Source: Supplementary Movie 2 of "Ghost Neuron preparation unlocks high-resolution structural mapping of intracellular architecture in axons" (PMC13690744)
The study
The authors develop a way to prepare cultured mouse neurons for cryo-electron microscopy. Neurons sit briefly in diluted (hypotonic) medium, then are blotted with filter paper and frozen at once. Live imaging is used to choose the dilution.

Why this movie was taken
Mitochondrial movement is used as an indicator of axon health. Explants of embryonic (E15.5) CD-1 mouse thalamus, grown 8-9 days in culture, extend long axons. MemGlow 488 marks the plasma membrane (blue) and MitoTracker Red CMXRos marks mitochondria (magenta), over a grey background image. Each panel is a pair showing the same field: left, in culture medium (320 mOsm); right, after the switch to 240 (A), 160 (B), 80 (C) or 0 mOsm (D). Only panel A is visible in the first frame; all four are visible in the last. Each image has its own clock in seconds; the last frame reads 260 s on the left and 780 s on the right (500 s in D). Images were taken every 20 s. Scale bar 20 µm.

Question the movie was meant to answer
Does lowering the osmolarity of the medium change how mitochondria move in axons, and if so, at which osmolarities?

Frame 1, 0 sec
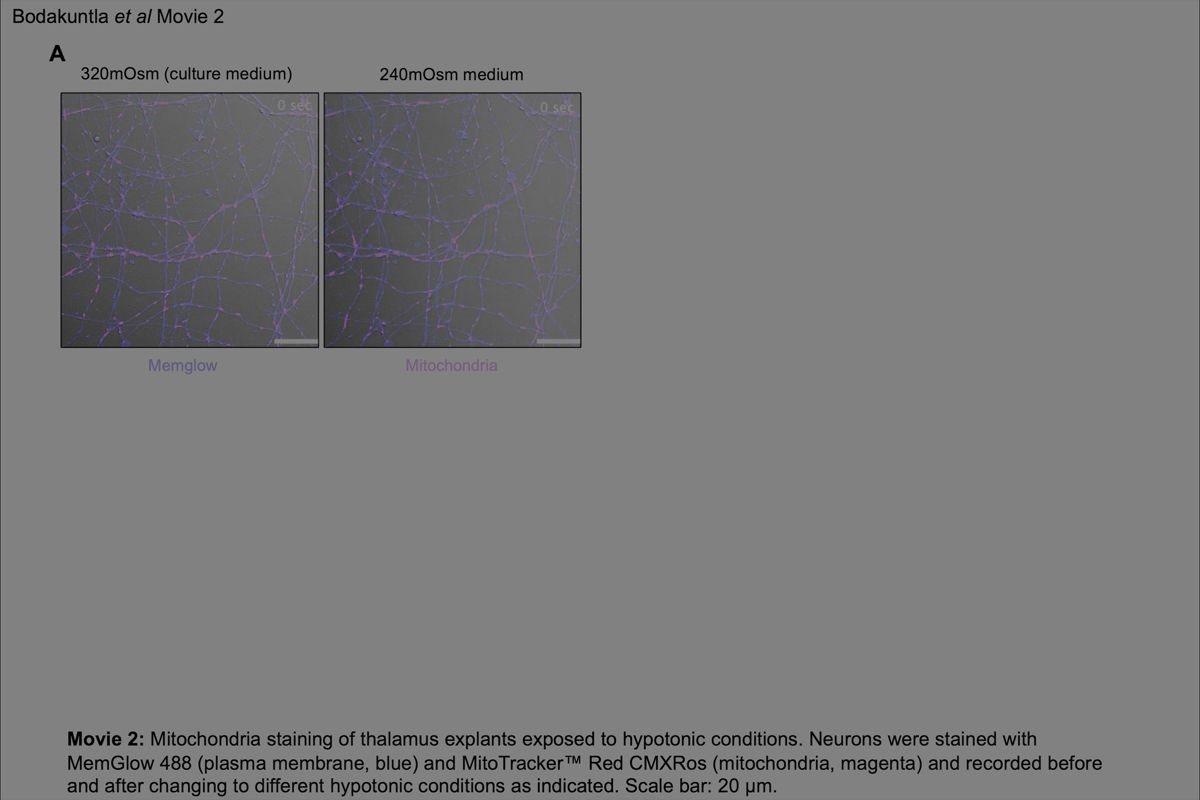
Thalamic axons from the explant form a mesh of long, thin processes, some running singly and others fasciculated into thicker bundles. From work in other neurons, each axon contains microtubules of uniform polarity, along which kinesin-1 carries mitochondria outward and dynein returns them, both through Miro-TRAK adaptors. Many axonal mitochondria are nonetheless docked at any moment, supplying ATP and buffering calcium locally. Movement therefore tests several things at once: intact tracks, working motors, ATP supply and low resting calcium.

The experiment challenges this with dilution. Water should enter the axon, swelling it and stretching its membrane; strong swelling could bead the axon, raise calcium or disrupt microtubules, any of which could stop transport. Milder dilution may be tolerated through ion efflux and volume recovery.

At time zero, in culture medium and at the start of the 240 mOsm recording, MemGlow outlines the same largely continuous network, with scattered small varicosities but no widespread beading. MitoTracker, whose loading depends on mitochondrial membrane potential, marks discrete short mitochondria spaced along axons and denser in the thick central bundle. The axons thus look structurally intact after the mild dilution, though a single, still-dim frame cannot show whether mitochondria are moving.

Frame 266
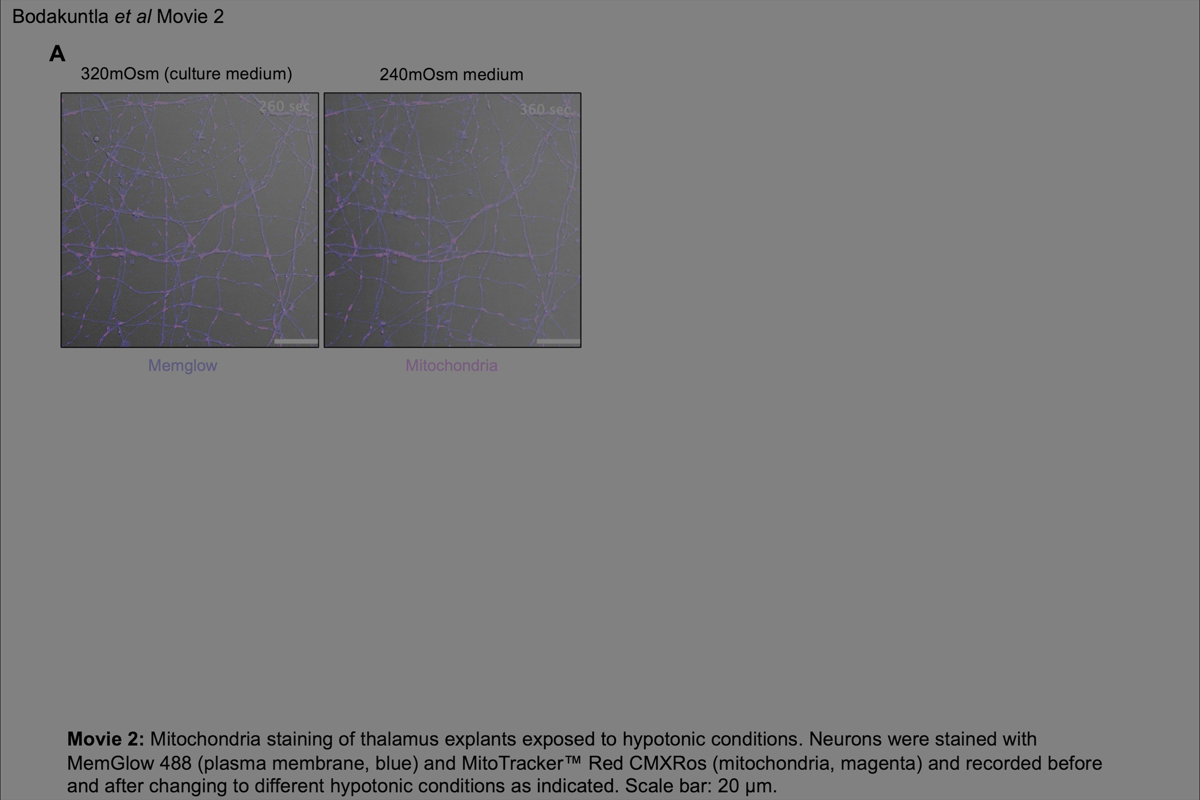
Axons at 240 mOsm still transport mitochondria and still grow six minutes into the recording, so this mild dilution has not arrested either. MitoTracker-labelled mitochondria change position along several thin axons, both in the tangle at the upper left and along the lower-left axon, and a few in the left half of the central bundle hop back and forth by several micrometres. Similar rearrangement occurred in culture medium over 260 s, after which that recording ends and its last image is held. Most mitochondria in the bundle and at its branch point stay in place in both media, consistent with a docked pool.

MemGlow shows two motile tips. A fan, probably a growth cone, creeps about 9 µm along a thin axon until it meets a rounded swelling there, with mitochondria in the shaft behind it. Near the lower right, a small cone beside a crossing of axons extends about 5 µm as a side branch. Such growth needs actin turnover and membrane supply. The shafts show no obvious new beading or breaks. Probably the tracks, motors and ATP supply remain adequate, with any swelling small or compensated by ion efflux; a modest change in speed or moving fraction could be missed.

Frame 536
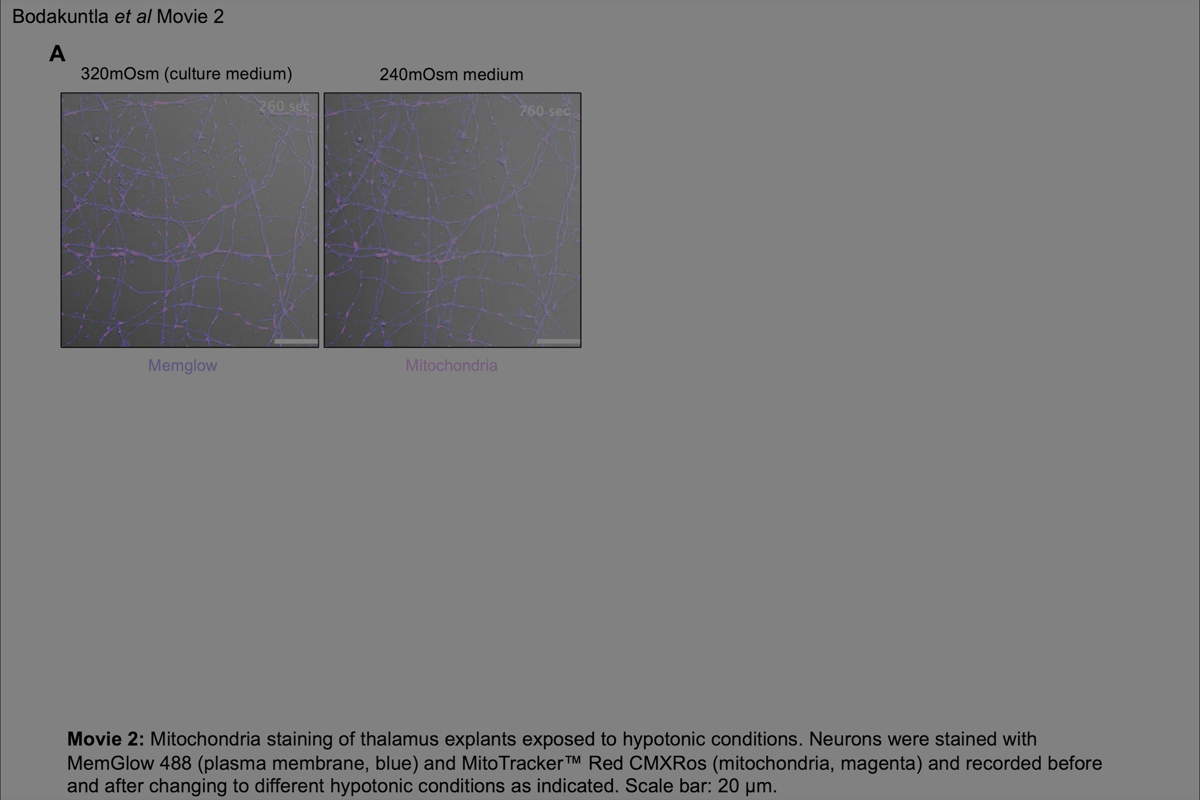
Axons at 240 mOsm go on moving mitochondria after the six-minute point, so the mild dilution has not caused a delayed arrest. On the lower-left axon a MitoTracker-labelled group travels about 15 µm between roughly 580 and 680 s, a net 0.15 µm/s. Near the lower right, the side branch that began growing earlier now receives a mitochondrion: MitoTracker signal enters the branch neck by about 480 s and lies well inside it by 760 s, behind a cone that still extends and withdraws fine processes. A young branch thus probably gains a local ATP and calcium-buffering supply. Most of the cluster in the left half of the central bundle stays in place, consistent with docking.

MemGlow shows the same axon courses without widespread beading or breaks. At the rounded swelling on the thin upper-right axon, the tip that arrived earlier has opened into a fan, as a growth cone does, with mitochondria gathered behind it. MitoTracker looks somewhat weaker overall; bleaching is a likely cause, and because CMXRos binds mitochondrial proteins after loading, this need not mean depolarisation. Probably microtubules and ATP supply remain adequate, but a partial slowing is not excluded.

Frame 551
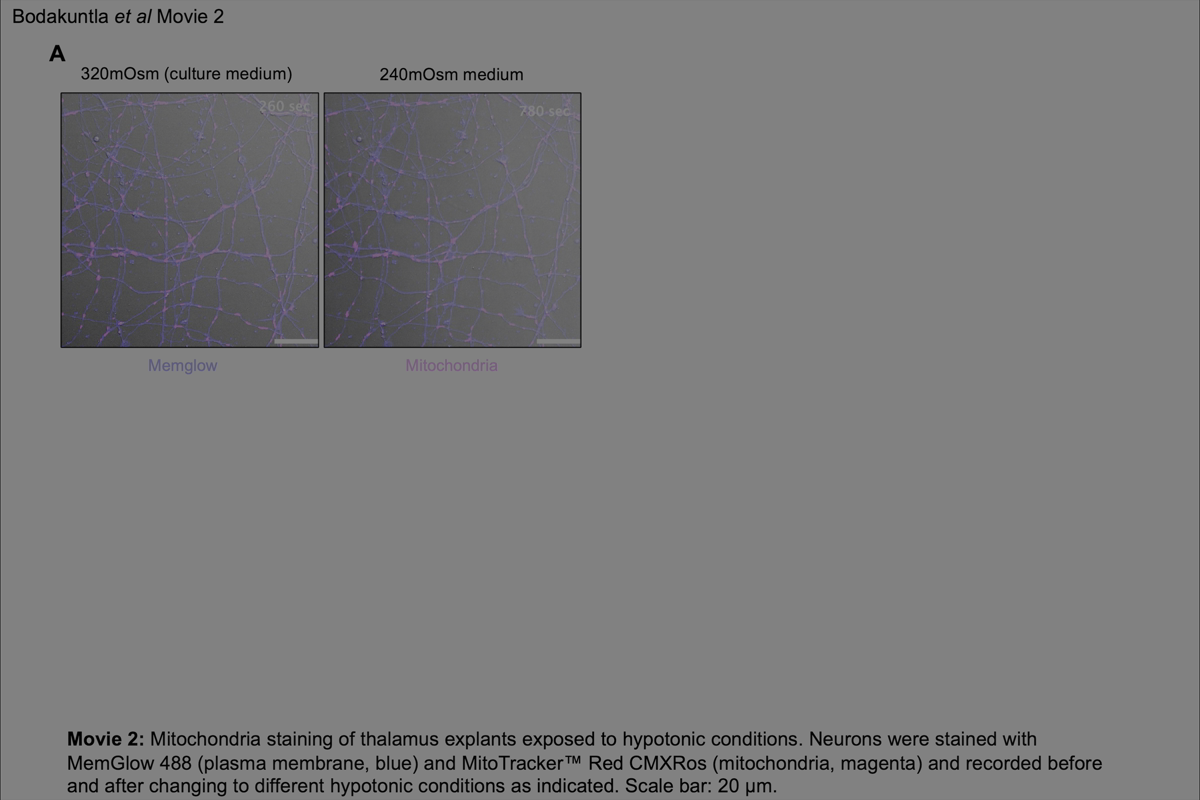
The axons at 240 mOsm reach the end of this recording, 13 minutes on its clock, without visible collapse, and most of the network changes little in this last 20 s. MitoTracker-labelled mitochondria in the left half of the central bundle and at its branch point keep essentially the same positions, as expected for a docked pool. On the lower-left axon, however, one mitochondrion shifts about 5 µm, roughly 0.25 µm/s, while its neighbours stay. Transport is therefore still running at the end.

From other neurons, a mitochondrion running at about 0.5 µm/s would cover roughly 10 µm in 20 s, half the scale bar, so most of those seen here were docked, paused or slow. That is common in healthy axons, and one interval cannot show whether dilution reduced the moving fraction.

MemGlow shows unbroken axons with no new beading, the growth-cone-like fan on the thin upper-right axon persists, and the mitochondrion in the young side branch remains there. Probably the membrane and cytoskeleton tolerate this mild osmotic load; the stronger dilutions remain untested.

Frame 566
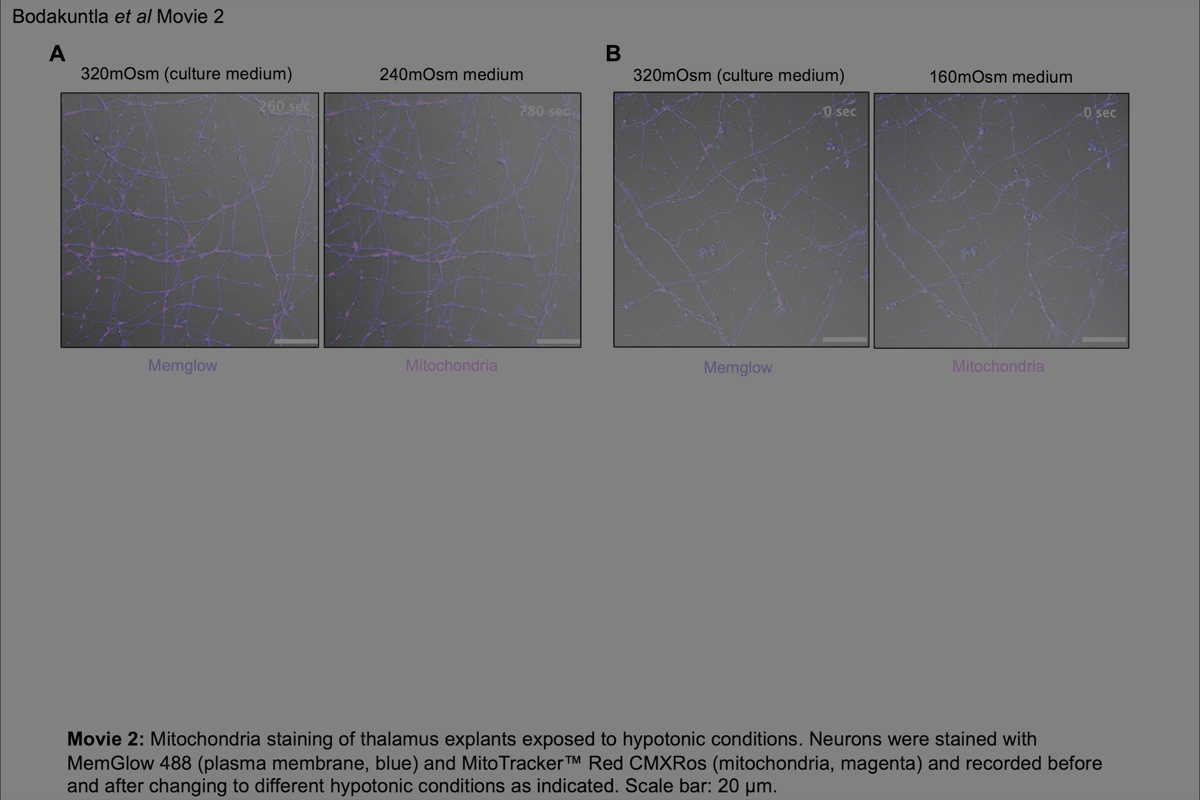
Panel B starts a stronger test on a different set of axons, while panel A is held on its last images. Halving osmolarity to 160 mOsm would double the water volume of an ideal osmometer, widening an axon of fixed length about 1.4-fold. Ion efflux and membrane reserves could reduce this swelling.

At the start of the 160 mOsm recording, MemGlow shows the main axons still continuous, following the same courses as in culture medium and no more than slightly wider. Small varicosities and rounded membrane clusters are already present before dilution, so they cannot be blamed on it. One axon ending in a growth-cone-like tip near the lower centre seems to reach farther in the 160 mOsm image, probably from outgrowth between recordings, though remodelling or a focus change is possible.

MitoTracker signal is fainter than in panel A, even in culture medium, although discrete mitochondria are about as numerous, so this field needs its own baseline. Each medium has only one time point here, so transport cannot yet be judged. Time zero also need not be the moment of dilution.

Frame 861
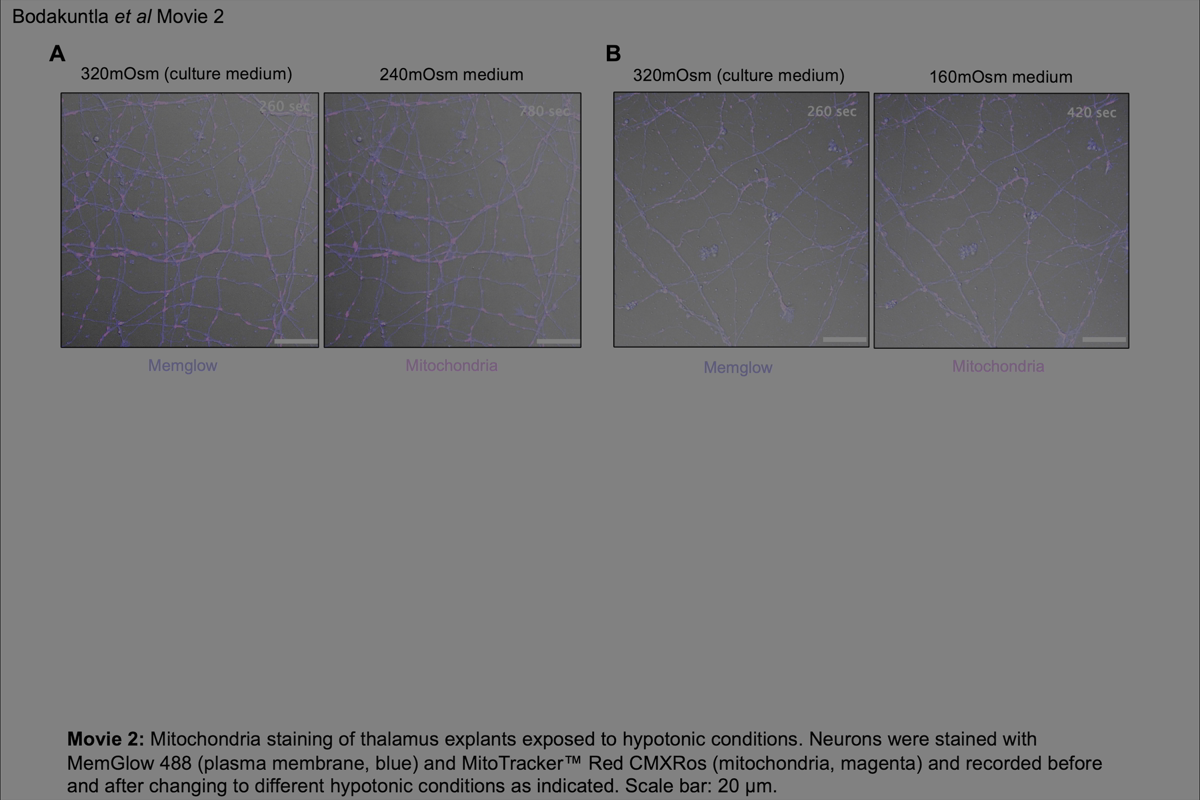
Axons in 160 mOsm keep their architecture for seven minutes, their mitochondria still move and one growth cone continues to advance. In culture medium, this cone near the lower centre crept forward only a few micrometres over 260 s. In 160 mOsm its neck advances about 7 µm in 420 s, roughly 1 µm/min, while the fan repeatedly spreads and thins and reaches the field edge. MitoTracker-labelled mitochondria in the neck are carried forward with it. This steady progress makes outgrowth a better explanation than a focus change. Advance would require actin turnover, adhesion, membrane addition and microtubule support behind the tip, suggesting that the cytoskeleton still works after a halving of osmolarity.

Some mitochondria in the shafts also move: one creeps about 10 µm in 200 s along a long oblique axon, and another shifts several micrometres along an axon near the cone. Many others stay docked, as in culture medium. Transport is thus not arrested, though these runs are slow and interrupted and a partial slowing is possible.

MemGlow shows the main axons unbroken, without widespread new beading, and the pre-existing membrane clusters persist. Probably ion efflux and membrane reserves limit the strain, though volume is not measured.

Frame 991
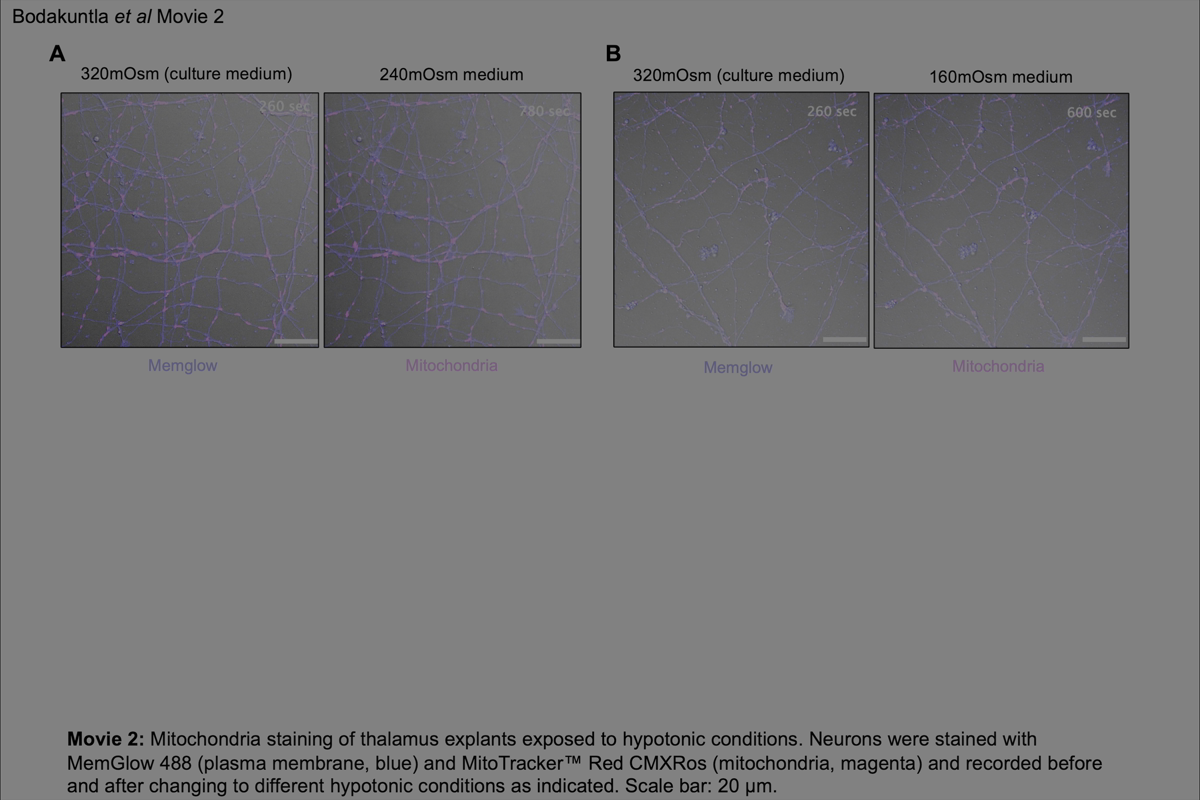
Axons in 160 mOsm stay intact and keep moving mitochondria to ten minutes, and the growth cone at the lower field edge remains active. The cone changes form rather than simply widening: it spreads as a fan at about 500-540 s, then by 600 s resolves into several fine, finger-like processes, probably filopodia. Such cycling between spread membrane and filopodia reflects actin-driven protrusion and withdrawal; it had already fanned out in culture medium, so swelling is not needed to explain it. Most of its leading edge now lies at or beyond the field edge, so forward progress can no longer be measured well. MitoTracker signal sits in the neck and centre of the cone, having travelled there with the advancing shaft.

Elsewhere, one mitochondrion on a thin oblique axon moves about 7 µm between roughly 540 and 600 s, while the row along the curved axon near the upper centre stays put, consistent with a docked pool. Motors, tracks and ATP supply therefore still support some transport.

MemGlow shows the main axons on the same courses, without new breaks or widespread beading, which argues against delayed cytoskeletal collapse.

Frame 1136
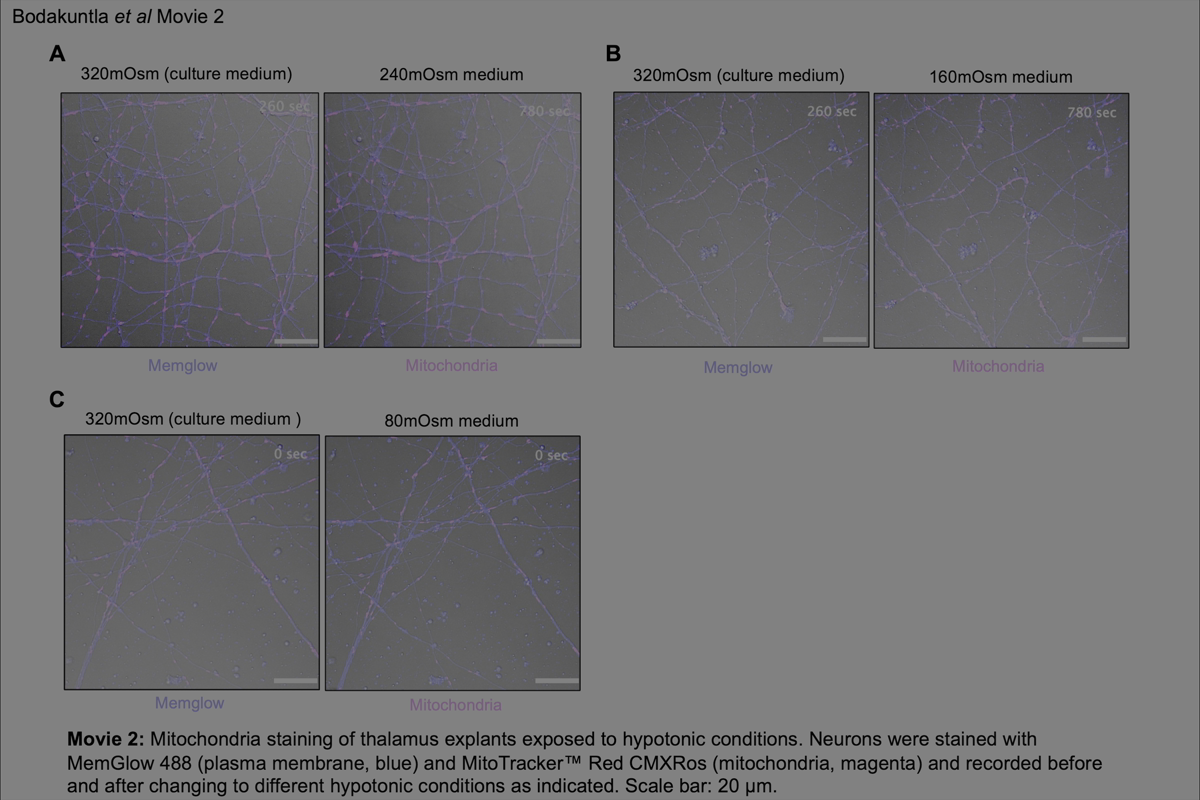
Axons at 160 mOsm complete their 13-minute recording without visible collapse: MemGlow still traces unbroken shafts, and the growth cone at the lower edge extends thin processes rather than retracting. Transport also continues, since MitoTracker-labelled mitochondria on an upper axon shift about 9 µm within roughly a minute after 600 s before joining a stationary cluster.

A new set of axons now faces 80 mOsm, a quarter of the starting osmolarity. An ideal osmometer would quadruple its water volume, doubling the diameter of an axon of fixed length. At time zero, the crossing bundles and long diagonal axon keep their courses, without doubling in width or widespread new beading. Either little water has entered yet, or membrane tension, the cytoskeleton and ion efflux limit swelling; thin axons are too close to the resolution limit to exclude some widening. Rounded membrane debris is already present in culture medium.

MitoTracker marks discrete, often elongated mitochondria in both media. Their positions differ in places, but movement before dilution could explain that, so later frames must test transport.

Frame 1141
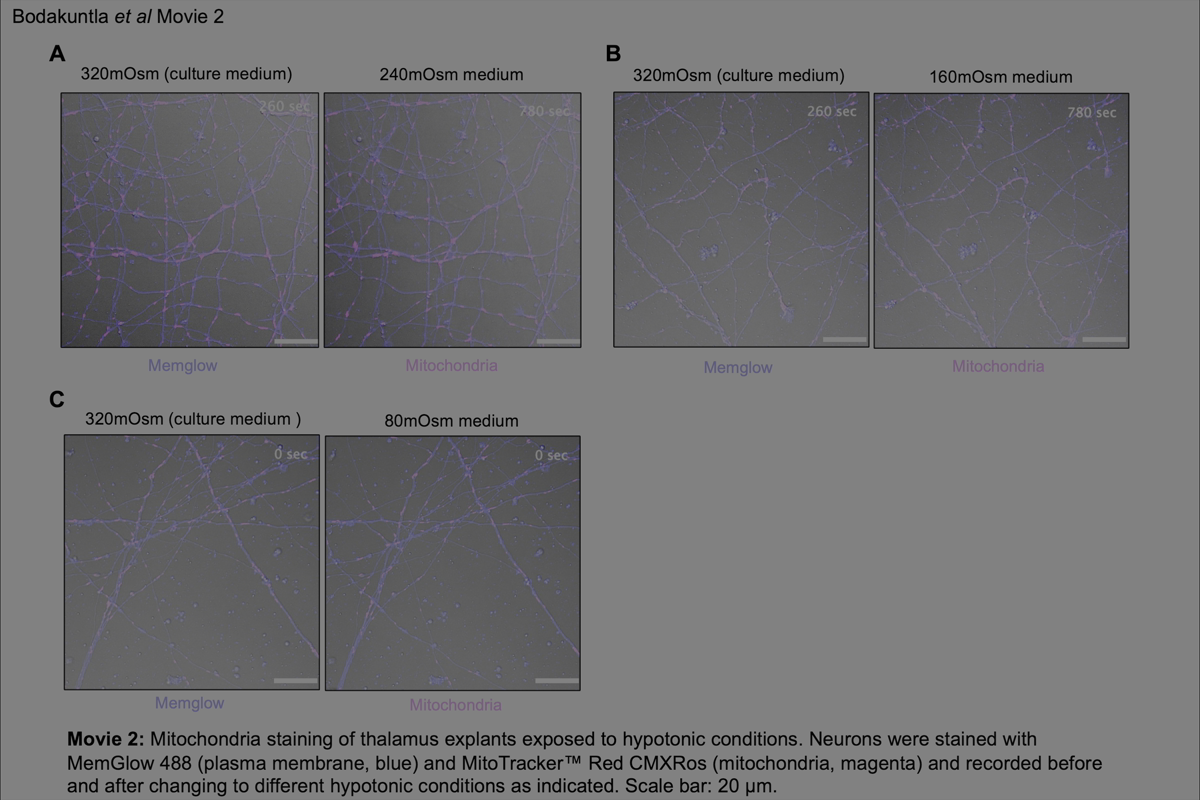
The axons in the 80 mOsm field have not visibly changed, because both clocks in this pair still read 0 s: this is the same starting moment shown again, not a further interval under hypotonic load. MemGlow still outlines the same crossing bundles and long diagonal axon, and the MitoTracker-labelled mitochondria sit where they were in each medium. Those unchanged positions therefore say nothing about docking or a transport arrest.

The biological question stays open. If the axons tolerate this fourfold dilution, their mitochondria should go on changing position as they did at 240 mOsm. If swelling raises calcium, depletes ATP or disrupts microtubules, mitochondria would probably stall, perhaps with beading of the shafts. Only later time points, judged against this field's own record in culture medium, can separate these outcomes.

